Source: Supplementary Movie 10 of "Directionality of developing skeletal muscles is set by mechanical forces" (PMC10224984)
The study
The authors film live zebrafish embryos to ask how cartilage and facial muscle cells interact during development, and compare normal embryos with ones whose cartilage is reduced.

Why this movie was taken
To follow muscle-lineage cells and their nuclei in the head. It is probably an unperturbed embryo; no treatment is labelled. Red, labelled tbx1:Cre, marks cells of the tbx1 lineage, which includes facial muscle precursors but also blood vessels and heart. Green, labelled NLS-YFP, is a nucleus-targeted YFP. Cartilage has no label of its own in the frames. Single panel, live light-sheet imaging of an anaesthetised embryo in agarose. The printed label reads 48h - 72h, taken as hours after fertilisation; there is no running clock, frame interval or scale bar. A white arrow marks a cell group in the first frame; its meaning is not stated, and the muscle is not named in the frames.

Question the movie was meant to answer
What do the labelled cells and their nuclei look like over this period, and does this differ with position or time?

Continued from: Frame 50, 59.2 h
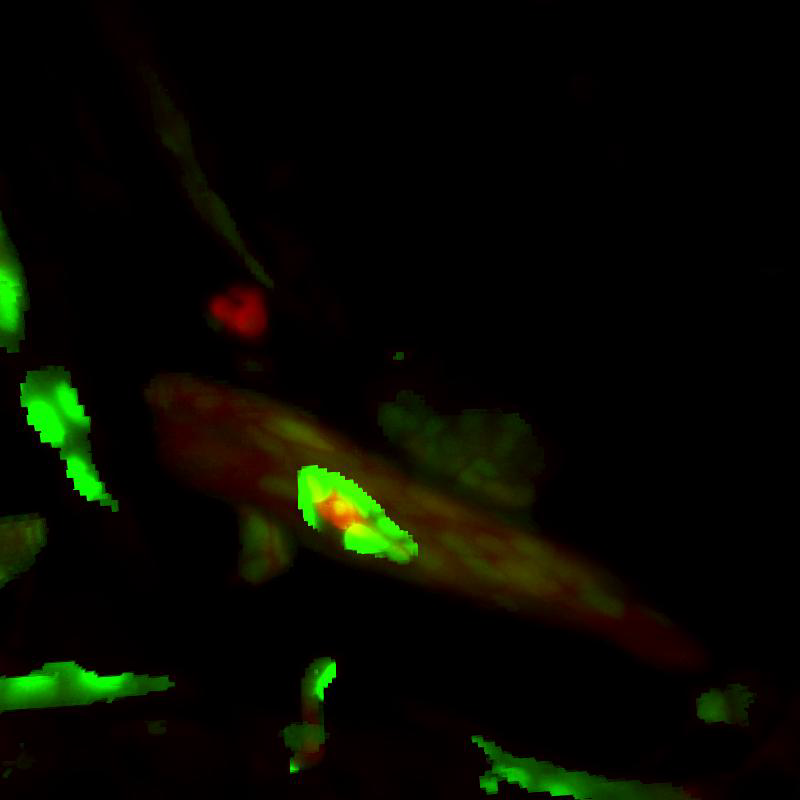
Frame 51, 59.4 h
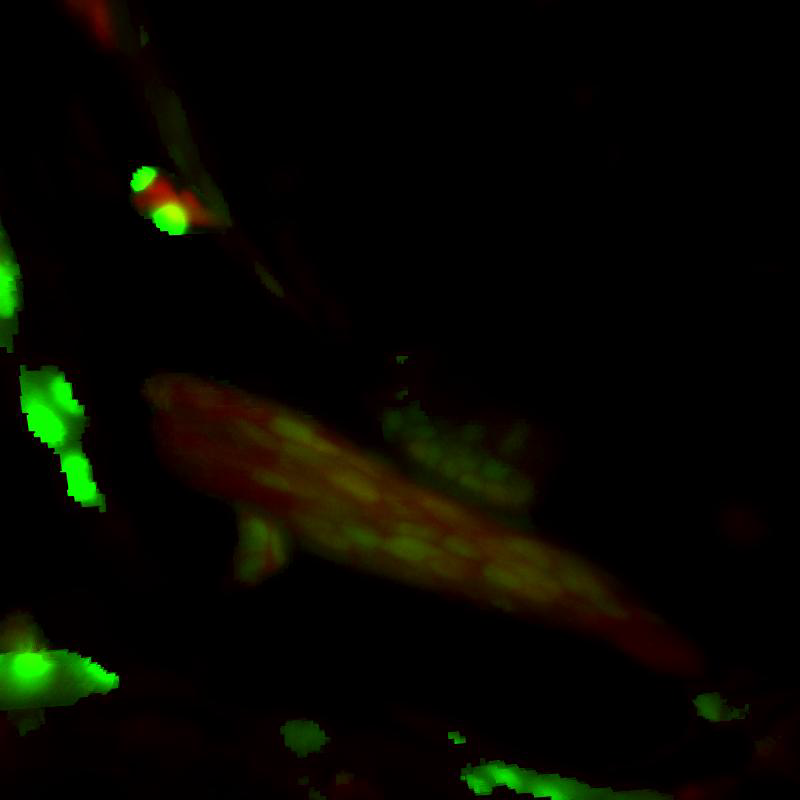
The arrowed muscle was undisturbed by the YFP-rich object that lay over it. That object is gone within about a quarter-hour, and the uncovered region shows oval nuclei still lengthwise in staggered rows, with tbx1-lineage signal between them and dominating both ends. The muscle's outline is essentially unchanged, so the object was probably a cell or cluster at another depth rather than part of the muscle. The side knob still holds two elongated nuclei side by side, and the adjoining rounded group again resolves into closely packed nuclei.

The slender cord now shows a small, narrow nucleus-like body beyond its main swelling, along a faint tbx1-lineage line. This supports a thin chain of elongated cells or a fibre, though a vessel is possible.

The YFP-poor lobed body has vanished, and two round YFP-rich bodies flank a tbx1-lineage core farther up the cord. Their different labelling makes a separate cell or pair likelier than the same cell migrating; division is not shown.

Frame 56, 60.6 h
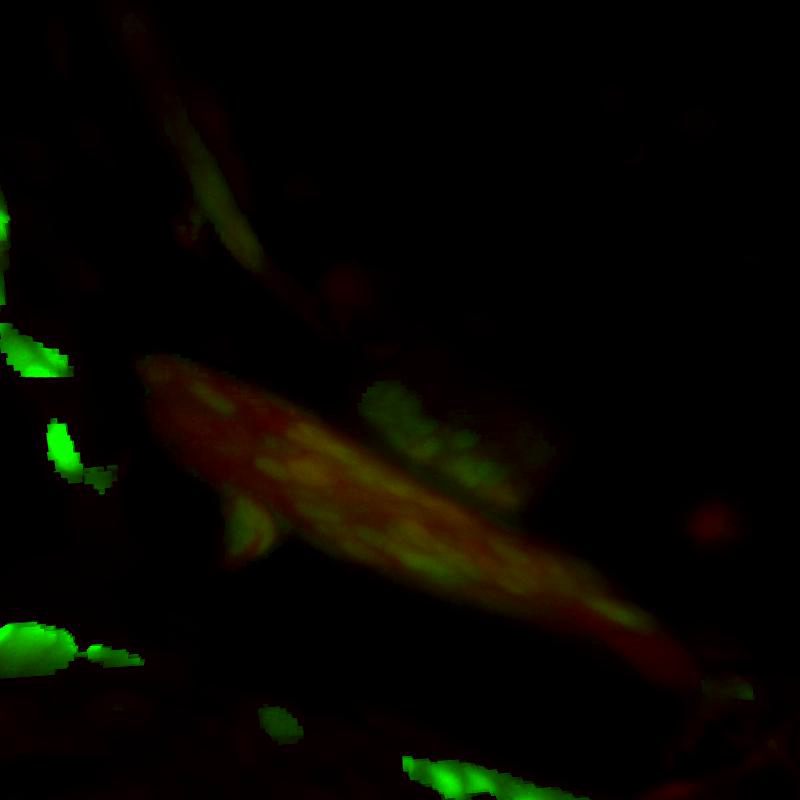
The arrowed muscle keeps its overall form, but its nuclear layout is more varied than I described: by 59.9 h a slender nucleus lies near each end, and both are still there at 60.6 h, aligned with the long axis. The nuclei are therefore sparse toward the ends rather than excluded from them, consistent with staggered, elongated cells or young fibres; migration along a fibre cannot be told from a change of depth. Muscle length rises by another 3% and its axis turns by about 3°. It is now more than a third longer than at 48 h and has turned by about 30°, while the slender cord has turned by roughly half as much. Turning of the head within the view could explain their shared part, but not the difference between them.

Beyond the tapered end, a YFP-poor tbx1-lineage body stays within a small area for about an hour, first round, then elongated at 59.9 h, then compact again and fainter. Its persistence suggests a single cell changing shape locally, perhaps a leukocyte, though movement through the imaged depth could contribute.

The YFP-positive strap separates into pieces by 60.1 h, but gaps in the neighbouring group open and close repeatedly, so masking is likelier than tissue breakage. The slender cord's spindle looks fuller, probably through better exposure.

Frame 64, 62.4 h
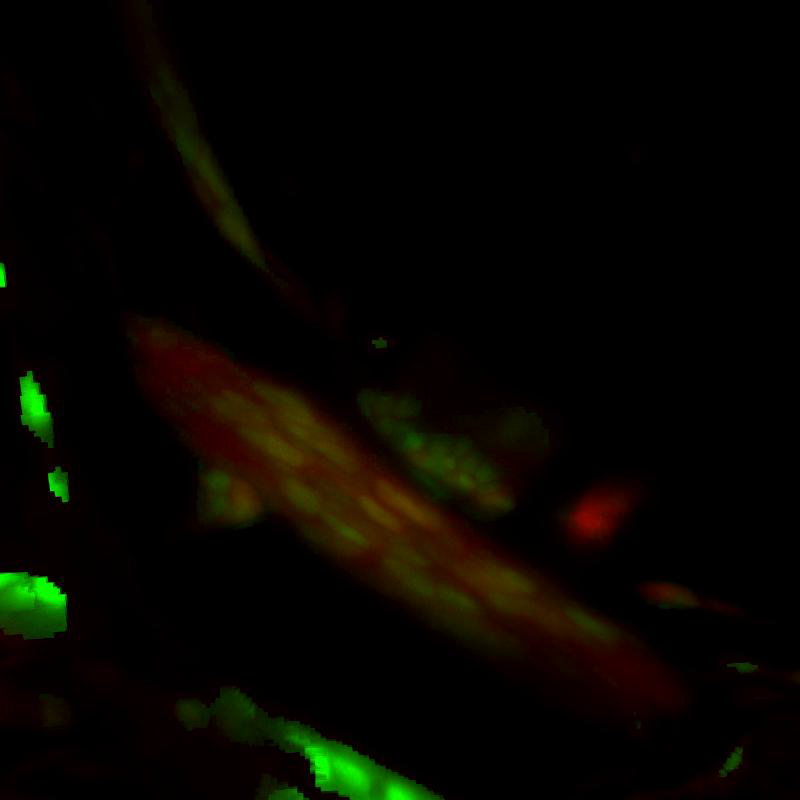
The arrowed muscle's two ends are exchanging shapes: its formerly narrow far end broadens noticeably by 61.7 h and stays broad, while the cord-side end, blunt since 51.4 h, narrows, making the muscle more nearly parallel-sided. Added or thickening fibres could broaden the far end, but the muscle also keeps turning, by about another 5°, so a rotated view through a layered muscle may explain part of it, along with the roughly 4% gain in apparent length. Oval nuclei remain lengthwise in staggered rows, now separated more clearly by tbx1-lineage signal. The slender nucleus at the cord-side end fades from view, so nuclear positions there are still depth-dependent.

The side knob, earlier showing a curved nucleus, resolves into at least two rounded ones, supporting a small cell group. The slender cord shows several elongated nuclei in sequence, strengthening the case for a thin muscle.

A spindle-shaped cell with YFP-positive and tbx1-lineage signal changes position and orientation beside the muscle from 61.7 h, possibly migrating. YFP-poor bodies appear from rod-like to irregular at separate sites, but cannot be linked as one cell.

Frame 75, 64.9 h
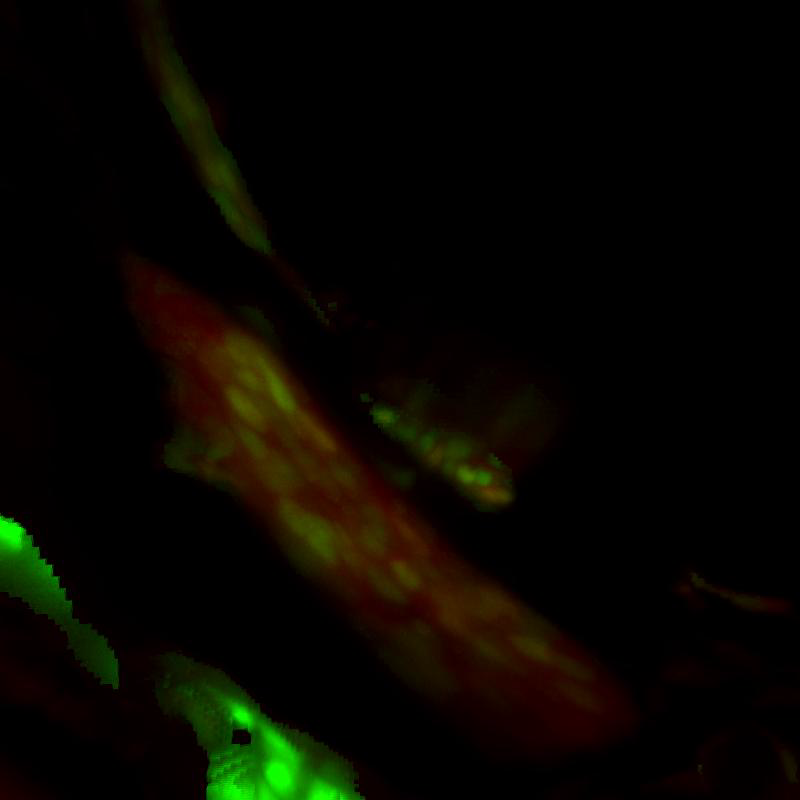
The arrowed muscle is swinging relative to its neighbours: its axis turns by about another 8° over 2.5 hours, while the slender cord, which had turned with it until about 60 h, and the adjoining rounded group barely change direction. That argues against simple turning of the embryo within the image plane. Growth or displacement of unlabelled cartilage could be moving the muscle's attachments, but a three-dimensional tilt could also affect structures at different depths unequally.

The muscle's taper has now reversed. Its far half widens by roughly 40% into a broad, rounded end, while the cord-side end narrows to a point; length rises by only about 2%. Added or thickening fibres are possible in the far half, as is a broader face coming into view. Nuclei remain mostly lengthwise, but several now look broader and less regular, and slender ones lie closer to the broad end. The pointed end still shows mainly tbx1-lineage signal.

The side knob becomes a pointed projection on a broad base by 63.3 h and stays so, perhaps a muscle slip or cells extending outward. Beyond it, an intensely YFP-positive mass has expanded in view into a broad triangle; its identity and whether it is growing are unclear. Strongly labelled bodies still come and go without traceable paths.

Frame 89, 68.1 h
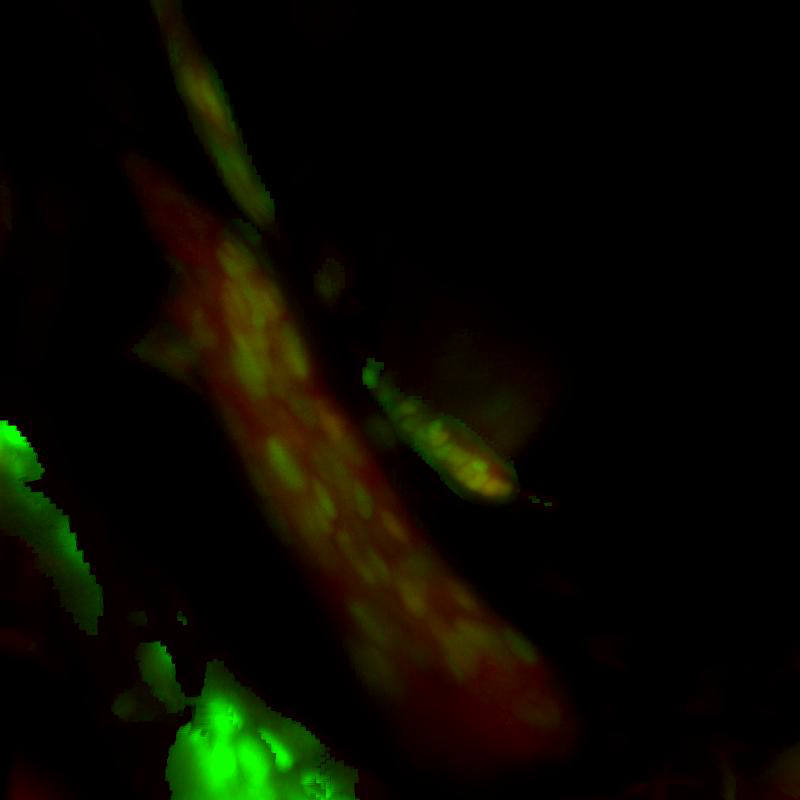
The arrowed muscle keeps swinging in the same direction, turning about another 10° in three hours at a steady pace, while the slender cord hardly turns. Its cord-side end, now the pointed one, also slides past the cord's tip until the two overlap side by side, so these structures are being displaced relative to each other. Growth of the unlabelled skeleton carrying their attachments could do this, although a tilt in depth remains possible. The muscle appears about 6% longer; the far half keeps the breadth it had gained by 64.9 h and its blunt end rounds further.

Its oval nuclei turn with it and lie lengthwise again, so the irregular shapes at 64.9 h were probably depth effects. The tip nearer the cord stays nucleus-poor. The pointed projection travels with the muscle, suggesting a real attachment. The rounded group nearby becomes a tapered spindle with nuclei nearly in file, perhaps a young muscle viewed more lengthwise.

YFP-poor tbx1-lineage cells, round at 65.4 h and spindle-shaped at 67.0 and 67.7 h, appear only briefly, consistent with passing cells. Two round YFP-rich bodies lie over the muscle only at 67.4 h, again too briefly to belong to it.

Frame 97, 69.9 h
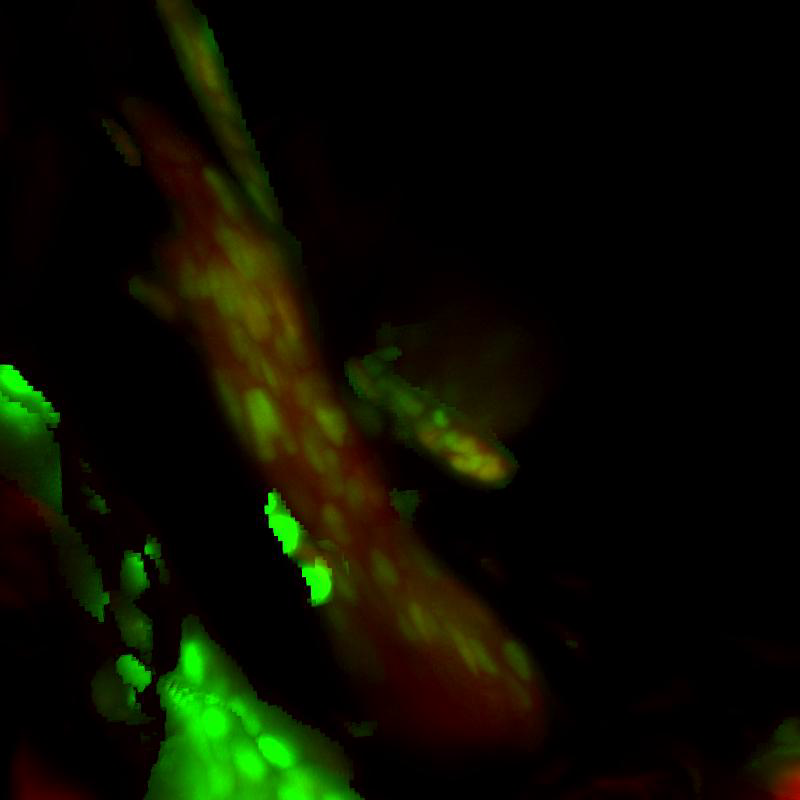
The arrowed muscle keeps turning the same way, about another 4° in 1.8 hours and perhaps slightly slower than before, while the slender cord holds its direction. The muscle's pointed end slides farther along the cord, roughly doubling their overlap, and its side projection travels with it, now as a narrow finger. This strengthens the case for relative displacement, possibly by growth of the unlabelled skeleton at its attachments, though depth tilt remains an alternative. The muscle's length rises by only a few percent here, but that continues a nearly unbroken climb to almost 60% above its length at 48 h, so it is being lengthened as well as moved.

Its nuclei stay lengthwise and staggered, but they are sparser in the half toward the blunt end, where tbx1-lineage signal fills wider gaps. Spreading along elongating fibres could do this; so could a changed depth.

The spindle alongside loses its clean taper as its narrow end becomes ragged. YFP-poor tbx1-lineage bodies lie over it only at 68.8 and 69.0 h, probably passing cells. Two YFP-rich bodies joined by tbx1-lineage signal appear at the muscle's edge only at 69.9 h, too abruptly for division.

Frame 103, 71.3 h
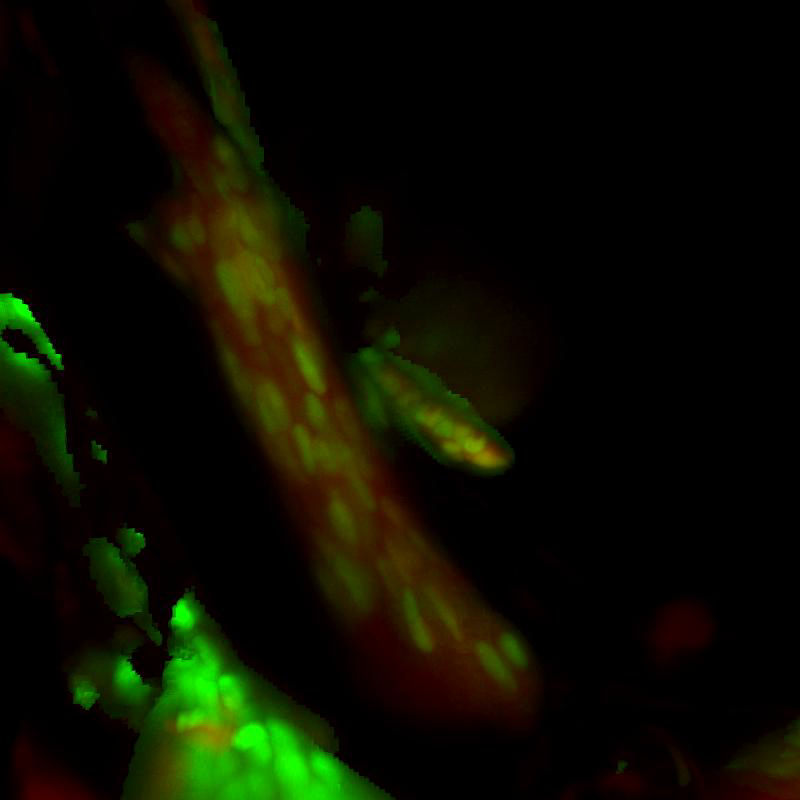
The arrowed muscle's swing is slowing: its axis turns only about 2° in 1.4 hours, no more than the cord's own small shift, so the two now lie nearly parallel. The muscle's tapered end still slides a little farther along the cord, carrying its side projection, so displacement at its attachments remains plausible. Length changes by only about 2%. Slender nuclei now stand out in staggered rows almost to the blunt end, so the sparseness at 69.9 h was probably partly depth. The spindle alongside regains its smooth taper with nuclei in file, so its ragged end was likely masking.

One small YFP-rich body appears successively from beside the spindle, to the muscle's edge, then along it toward the cord between 70.2 and 71.1 h. This is a good candidate for a migrating cell, though its identity is unknown. The paired bodies at 69.9 h give way to a chain of at least three over the muscle at 70.2 h, gone by 70.4 h, so a vessel segment or cell cluster is likelier than a dividing cell.

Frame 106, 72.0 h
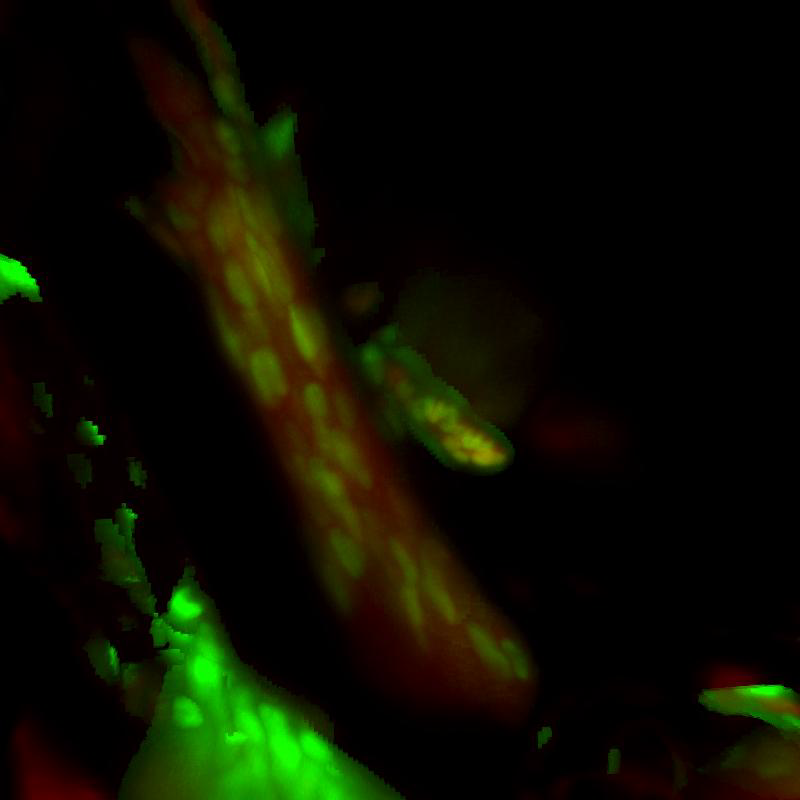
The arrowed muscle has essentially stopped swinging: over the last 40 minutes its axis and the cord's stay nearly parallel, and its length rises only 1-2%. If skeletal growth was moving its attachments, that displacement has paused or slowed; a depth tilt settling would look the same. Its nuclei remain lengthwise in staggered rows. Those mid-muscle appear plumper, probably from depth, while a slender pair stays near the blunt end.

A chain of three YFP-rich bodies overlies the muscle only at 71.5 h, and a bent, elongated structure touches the blunt end only at 71.8 h, too briefly to be new fibres. A YFP-poor tbx1-lineage body beyond that end shifts slightly and goes from round to elongated by 71.8 h, perhaps one migrating cell.

Across the day, this muscle became more than 60% longer in view, turned by nearly 60° and exchanged the shapes of its two ends, while its nuclear order hardly changed. Nuclei were elongated and aligned here, rounder or more crowded in some neighbours, but depth and viewing angle limit that comparison, and fusion and cartilage's role remain unshown.

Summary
Head muscles form as mesodermal myoblasts align, fuse and attach to the developing skeleton. Here the arrowed muscle, probably the adductor mandibulae that closes the jaw, stayed a coherent bundle while it lengthened and turned. At 48 h it was a broad spindle with mostly diffuse YFP; once the image changed, oval nuclei lay lengthwise in staggered rows, an order that persisted to 72 h. The opening image is held up to the label 50.3 h, so labelled ages early on run up to about two hours ahead of the embryo.

Growth was steady: steps of a few percent added up to a rise of more than 60% in apparent length. Until about 60 h the muscle lengthened and slimmed; then its far half broadened. Its ends exchanged shapes: the cord-side end went from blunt to pointed as the far end went from tapered to blunt. It turned by nearly 60° and the slender cord by about 20°, mostly before 60 h, and the two were nearly parallel by 71 h. Cartilage growth shifting the attachments could contribute, but cartilage is unlabelled, and tilt in depth could alter these measurements. Strongly labelled cells beside the muscle came and went within an hour, many probably through masking or depth.

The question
The movie answers partly. In the arrowed muscle, nuclei are oval to slender, typically about two and a half times as long as wide, and aligned, with tbx1-lineage signal between them (54.2, 58.1 and 72.0 h). Over time they appear more widely spaced. The tbx1-lineage signal roughly doubles by about 59 h and then levels off, while YFP falls by about half by 65 h and partly recovers; accumulation of the reporter or cytoplasm could explain this, as could depth or display. Position matters: nuclei crowd the middle early, and the end nearer the cord is nucleus-poor at 64.9 and 72.0 h, whereas slender nuclei approach the far end. The neighbouring group showed rounder nuclei at 56.5 h and a tapered file by 68.1 h. Without cell borders, complete depth or a cartilage-reduced embryo, fusion, nuclear counts and cartilage's influence remain unresolved.

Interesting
First, the muscle lengthens while turning relative to the cord. A companion recording from the same study, with cartilage labelled, shows the adductor mandibulae lengthening and turning over the palatoquadrate as that cartilage extends, which makes moving attachments a good explanation here. I am fairly sure of the apparent change, less sure of the cause. Three-dimensional tracking with labelled cartilage and tendon, then local cartilage ablation, would test it.

Second, nearly all the elongation lies between the side projection and the far end: that part about doubles, while the part from the projection to the cord-side tip hardly lengthens. Growth may be uneven along the muscle, or the projection may shift along it. Confidence is moderate for the pattern and low for the cause. Photoconverting a few nuclei and labelling membranes would show where fibres extend and whether nuclei move.

Third, YFP-poor tbx1-lineage bodies change shape near the muscle, notably from 59.4 to 60.6 h. They could be migrating leukocytes or other cells with weak YFP expression. I am moderately sure some are cells, unsure of their identity. Faster volumetric imaging with macrophage and endothelial reporters would distinguish them.

